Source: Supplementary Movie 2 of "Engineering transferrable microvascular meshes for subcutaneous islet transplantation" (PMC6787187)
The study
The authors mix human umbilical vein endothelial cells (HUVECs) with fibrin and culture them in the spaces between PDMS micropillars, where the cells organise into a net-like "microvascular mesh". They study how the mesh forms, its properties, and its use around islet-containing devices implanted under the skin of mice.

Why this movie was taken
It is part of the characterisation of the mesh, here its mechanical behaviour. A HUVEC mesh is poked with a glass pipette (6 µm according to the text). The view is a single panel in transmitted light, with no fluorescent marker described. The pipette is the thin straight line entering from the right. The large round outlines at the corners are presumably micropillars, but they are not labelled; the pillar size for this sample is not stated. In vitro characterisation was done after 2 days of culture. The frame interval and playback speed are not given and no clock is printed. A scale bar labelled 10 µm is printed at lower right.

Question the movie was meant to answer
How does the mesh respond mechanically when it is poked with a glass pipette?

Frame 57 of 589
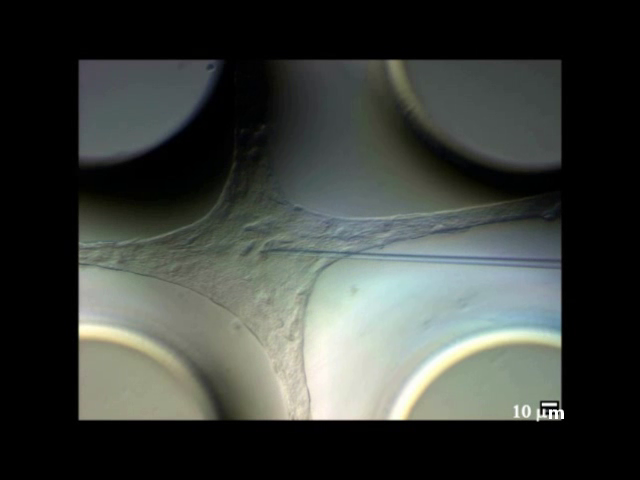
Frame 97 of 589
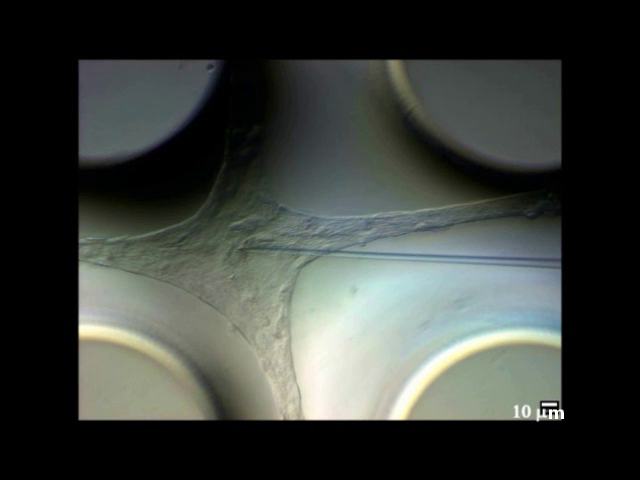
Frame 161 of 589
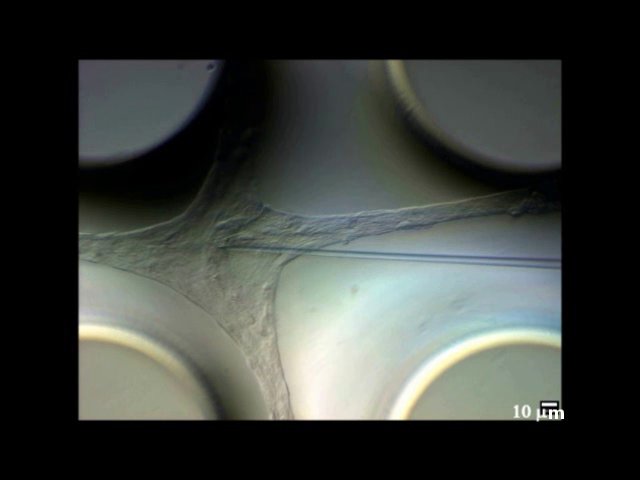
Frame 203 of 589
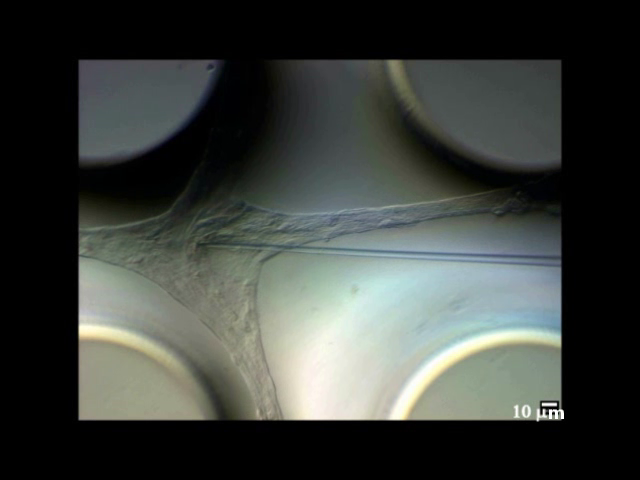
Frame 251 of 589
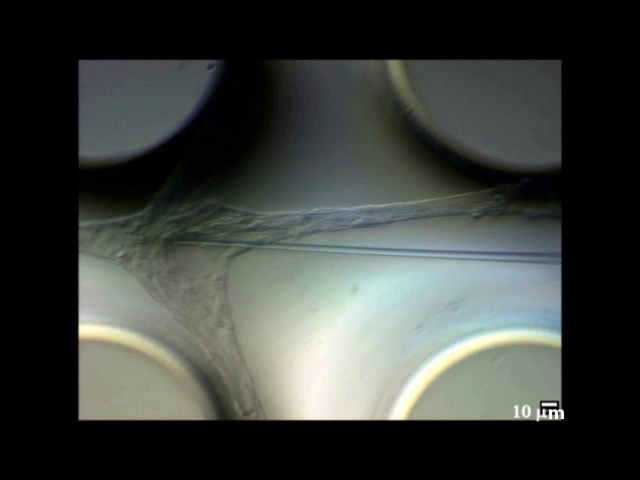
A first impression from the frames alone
Neighbouring mesh unit is hauled through the pillar gap, so load spreads well beyond the poked junction. Seen: the knobbly cluster enters at the edge of view and is towed through the gap between the right-hand pillars. Summing the note-by-note shifts, it moves very roughly 90-100 µm, about three quarters of the node's travel over the same frames. A broadening fan with oblique ridges, apparently the start of the next junction, is pulled in behind it. Inference: this gap does not act as a fixed anchor, and most of the extension lies beyond the visible arm. The mesh may therefore share a local poke across several units, which would matter for handling and wrapping a device and is not captured by strain measured in one arm.

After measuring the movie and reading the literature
Poked net slides through one pillar gap
In one poke of one junction in a net of blood-vessel cells, tissue on the far side of the gap between the two right-hand pillars slid through by about 70% of the pushed distance and came most of the way back, so that one gap did not hold the net in place.

What could not be tested comes first. There is one poke, no force reading, no view of the next junction's centre, and no way to exclude contact between pipette shaft and neighbouring tissue. The claim is therefore about one gap of four around one junction.

A mesh of endothelial cells and fibrin hangs among PDMS pillars. A glass pipette pushes one junction to the left, and tissue from beyond the two right-hand pillars follows. A bright bead in a knobbly cluster, first seen at the right edge near frame 57, moves 139 px left by frame 435 and crosses the narrowest part of the gap. The arm beside the poked junction moves 192 px. The ratio starts near 0.82 and falls to 0.72. Pillars stay essentially fixed. By the printed bar the bead travels about 90 µm, but that bar does not fit the paper's listed pillar sizes.

The arm between junction and knob lengthens by about 28% as the knob moves, so it is being stretched. The fan behind moves at about the knob's speed. On withdrawal the bead goes back through the gap, at least 124 of 139 px before leaving view.

The simple reading is that this gap guides the strand without holding it, and that tension tows what lies beyond. That the fan is the flank of the next junction is inferred. Some results sit less well. The ratio falls as the poke grows. In two of five intervals part of the fan moves about 1 px more than the arm ahead, just as the blurred thick part of the pipette enters. The knob track also outruns the arm in front of it. Direct dragging by the shaft may therefore add to the late motion, though it does not explain an arm that lengthens from the start. In the other three arms nothing could be followed through the gap, and tissue near the upper-left pillar moved least, with poor tracking.

The paper reports that the mesh moved about 150 µm and recovered. Its Fig. 2f shows the cluster in the gap without comment. Its simulation treats pillar contact as frictionless and has only boundary pillars carry the mesh, so towing is expected. Long-range transmission in fibrin, fibre matrices and suspended microtissues is known. What remains new is the size of the pass-through at one gap: a modest check on the model, and a warning that 150 µm is not strain in one arm. A wider view with displacement mapping would settle range and cause.

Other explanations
1. The pipette shaft or its out-of-focus shoulder (blur, frames 371-467) drags the neighbouring tissue. For: the fan edge meets the blur at frames 399-453; the two intervals in which part of the fan outruns the arm, 371-387 and 387-399, are when the blur enters; off-screen contact cannot be excluded. Against: the knob is already moving from frame 57; the fan goes at knob speed, slower than the node; the arm lengthens throughout, where a neighbour pushed by the shaft would tend to slacken it. Main cause 0.2; some late contribution is more likely than that.
2. The arm is clamped just outside the field and only stretches. Against: the fan moves almost uniformly up to near the edge. A fall of about 1 px near the edge in some intervals leaves a hold one or two pillars away possible. 0.05 for a clamp just outside.
3. Slack tissue at another depth. Against: the fan is in focus, continuous with the arm edge and moves with the knob. For: the high early ratio would suit some slack. 0.05.
4. Drift or splice: pillars essentially stay fixed. Under 0.01.

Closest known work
PMC6787187 (source, opened) is nearest: same poke, and a model in which inner pillars do not anchor. What is left as new is the measured 0.72-0.83 pass-through at one gap.
PMC9911700 (opened): local optogenetic contraction in fibroblast-collagen microtissues, with displacement and strain propagation mapped. Same idea of a local perturbation spreading in suspended contractile tissue; differs in cells, actuator and the lack of a junction lattice.
PMC10797481 (opened): endothelial cells on suspended synthetic fibres move matrix up to 250 µm away; cell-generated, before a network exists.
PMC2711623 (opened): cells on fibrin displace beads 250-450 µm away; micron displacements, no mesh.
PMC5037370 and PMC12152469 (search openings only): stretch of microtissues and of free-standing fibroblast sheets.
Eight searches gave no paper with this measurement; they cover openly licensed titles and abstracts only.

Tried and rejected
Drift: rejected by pillar tracking. Chained tracking of the fan back to rest failed at the image edge (tracks stuck at x about 551); replaced by frame-pair matching. Whether the blur moves with shaft or tissue: ambiguous; bright edge 541 to 527.5 like the node (14 px), dark edge 543 to 536 nearer the knob (9 px), frames 399-435. Zero-point extrapolation of displacement: unstable. Low-load hysteresis: mostly chained-tracker error, but a few px remain. Other three arms, frames 57-371: node 163 px; lower arm 105-118; left arm 56-95, cut short by the frame edge; upper arm 22-120, smallest nearest the upper-left pillar, with low correlations. No tissue could be followed through those gaps, and the upper one may hold more, so the claim is not extended to them.

